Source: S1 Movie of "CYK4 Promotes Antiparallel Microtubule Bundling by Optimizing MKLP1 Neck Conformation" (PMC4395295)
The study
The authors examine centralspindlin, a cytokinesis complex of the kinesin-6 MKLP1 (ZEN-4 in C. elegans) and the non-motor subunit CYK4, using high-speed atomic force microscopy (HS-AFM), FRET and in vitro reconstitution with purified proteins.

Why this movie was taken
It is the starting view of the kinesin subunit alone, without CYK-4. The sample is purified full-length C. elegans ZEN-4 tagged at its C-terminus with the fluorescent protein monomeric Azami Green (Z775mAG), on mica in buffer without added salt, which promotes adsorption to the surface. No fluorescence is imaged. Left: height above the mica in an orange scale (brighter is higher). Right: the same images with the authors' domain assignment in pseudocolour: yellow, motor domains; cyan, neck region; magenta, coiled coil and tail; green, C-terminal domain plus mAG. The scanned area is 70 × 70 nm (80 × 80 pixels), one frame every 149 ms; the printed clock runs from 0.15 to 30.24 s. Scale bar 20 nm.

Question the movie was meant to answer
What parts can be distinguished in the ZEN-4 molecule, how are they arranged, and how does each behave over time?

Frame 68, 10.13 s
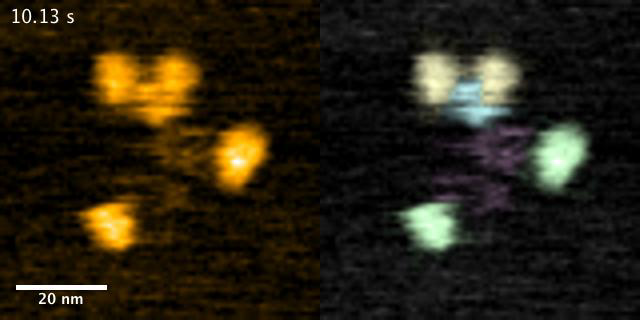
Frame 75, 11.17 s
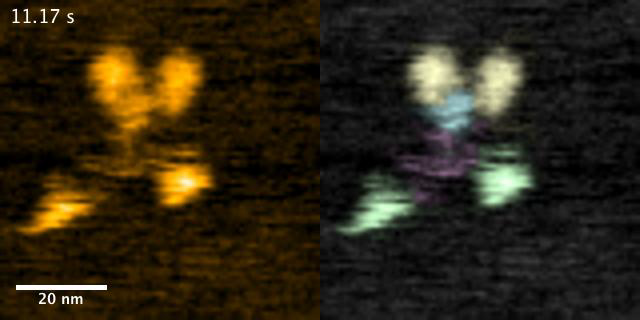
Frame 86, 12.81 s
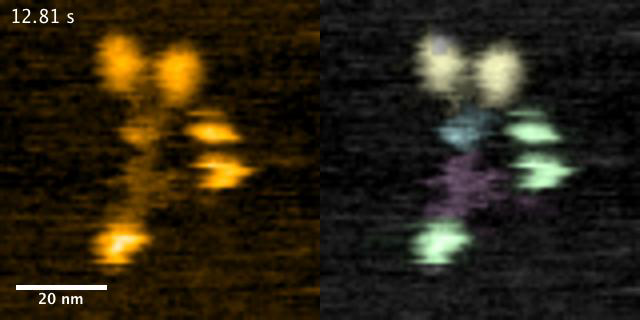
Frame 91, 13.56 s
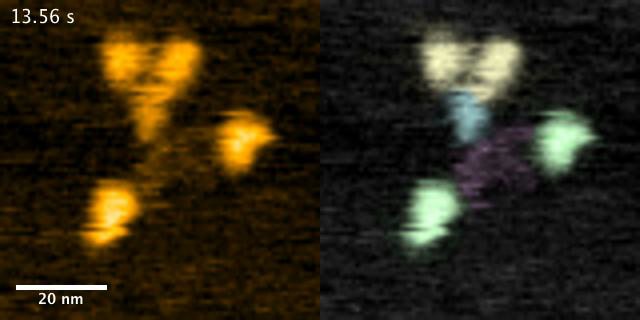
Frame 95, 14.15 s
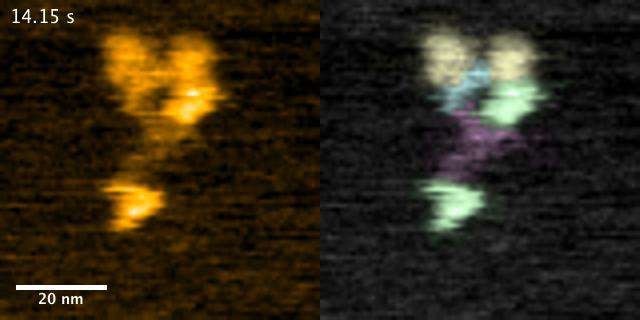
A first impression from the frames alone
The neck moves as a bead away from both motor domains and reconnects within about half a second. Seen: at 12.81 s (frame 86) a discrete low neck lump lies about 14 nm from the head midpoint with only faint material between. It is closer at 12.07 s (frame 81) and forms a continuous V with the heads by 13.56 s (frame 91). Head spacing stays 12-13 nm throughout. Inference: the links from each head to the globular neck lengthen reversibly, by partial unfolding or by paying out a disordered segment, and this does not pull the heads. A folded module on extensible linkers differs from the short, stiff neck linkers of processive kinesins, and CYK-4 docking here could stop such excursions. Tip force or adsorption of the neck to mica could also stretch it.

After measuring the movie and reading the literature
Kinesin's neck lump briefly strays from its heads
Once in a 30-second film of one kinesin molecule on mica, the small lump joining the two motor heads shifted about 6 nm further from them and came back within about half a second; what caused this was not tested.

ZEN-4 is a two-headed kinesin whose heads are joined to the stalk by an unusually long neck, part of which folds into a small lump. The first reader saw this lump leave both heads and come back. The tests that would show why (changed tip force, reversed scanning, many molecules) cannot be run on these files, so only the movement is established.

The movement is real, but it is one event in one molecule. The distance from the lump to the midpoint of the heads jumps from 8.1 nm in frame 84 to 14.8 in frame 85, then falls through 13.4, 10.7 and 9.7 to 7.5 nm in frame 89. The two high values are the largest of 203 frames, while the heads stay 12 nm apart and do not shift. Both C-terminal domains are visible elsewhere. At its farthest point the lump is still clearly joined to the heads. It looks separate in frame 86 alone, where faint material 0.5-0.6 nm high remains, about four times the background noise. It is joined again by frame 88.

The neck wanders throughout, with an SD near 2 nm, and another extension, to 12.4 nm, appears at frames 107-110 without a gap. I read the event as the far end of this wandering, plus one frame in which the links were too thin or mobile to image well. That is inference.

Several measurements limit the first reader's ideas. The lump's volume is not reduced at the peak, which argues against unfolding, though frame 87 is low and thin. The event did not recur in five other movies (largest distances 9.6-12.2 nm in four); the fifth, with the only matched no-salt molecules, was judged by eye on sampled frames. The distance is no greater without CYK-4 than with it, one molecule each. The no-salt molecule is the most spread of those measured, which fits adsorption, and the authors warn of such artificial extension. The displacement lies along the slow scan axis, so tip force is not excluded.

The text I read does not describe the excursion, and Fig 2A shows only frames just after it. But the schematics already draw a compact globule on thin links and a long flexible neck that CYK-4 restrains, and a later paper repeats the idea. S4E Fig could not be checked. What is left as new is one example, followed in time, of flexibility the authors had already proposed.

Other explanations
1. Tip dragging or scan-time distortion, about 18%. FOR: displacement is along the slow scan axis, and the lump in frame 86 spans only about four raw lines, roughly 7 ms. AGAINST: displaced in two consecutive frames and not smeared like the C-terminal domains. Not excluded; not testable here.

2. The far lump is proximal coiled coil, or neck plus coiled coil in line, about 10%. FOR: frame 85 shows a continuous column 10-18 nm below the heads, neck area volume is then above median (73 against 52 nm3), and in frame 87 the column runs into magenta material. AGAINST: in frame 86 only 0.5-1.0 nm of height is left at 7-10 nm.

3. A passing C-terminal domain, under 2%: both are seen elsewhere in frames 85 and 86.

4. Reversible unfolding of the globule, about 5%. FOR: peak height in frames 85-87 (1.87, 1.75, 1.41 nm) is below the median 2.06, and frame 87 has a low volume (36 nm3). AGAINST: volume at the peak of the event (73, 56 nm3) is not reduced.

5. CYK-4 stops such excursions: the comparison went against it. 95th percentile d is 8.6 nm with C120 (S4) and 8.1 nm without it (S2); medians 5.2 and 4.2 nm. One molecule each, so weak. The largest value is lower with C120 (9.6 against 11.1 nm), which is too little to use.

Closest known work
Nearest, opened: PMC4395295 (source). Same molecule and movie; it already proposes a compact globule joined to the motors by flexible links and restricted by CYK-4. Left as new: only the time course of head-neck distance and this one excursion.

PMC7876049 (opened at passages): same group, 2021; part of the MKLP1 neck is folded, heads about 13 nm apart and flexibly linked via long necks. No excursion in those passages.

PMC4785793 (found in a check, not opened): HS-AFM of flexible condensin coiled coils; a lead for the same kind of fluctuation. PMC2973807 (found in a check, not opened): modelling of extended kinesin neck linkers; a lead.

Six searches listed no paper that by title or opening reports this motion.

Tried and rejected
Drift or stage jump: heads steady in frames 84-88. Repeated or spliced frames: none in 80-94. C-terminal domain in place of neck: both visible elsewhere. Volume loss as a sign of unfolding: absent in frames 85 and 86, though frame 87 is low (36 nm3). CYK-4 restriction of head-neck distance: not seen between S2 and S4. A complete break: 0.5-0.6 nm of material stands about four SD above background. Not run: tip force, scan direction, frame-by-frame measurement of the S7 no-salt molecules. One script failed and was redone.

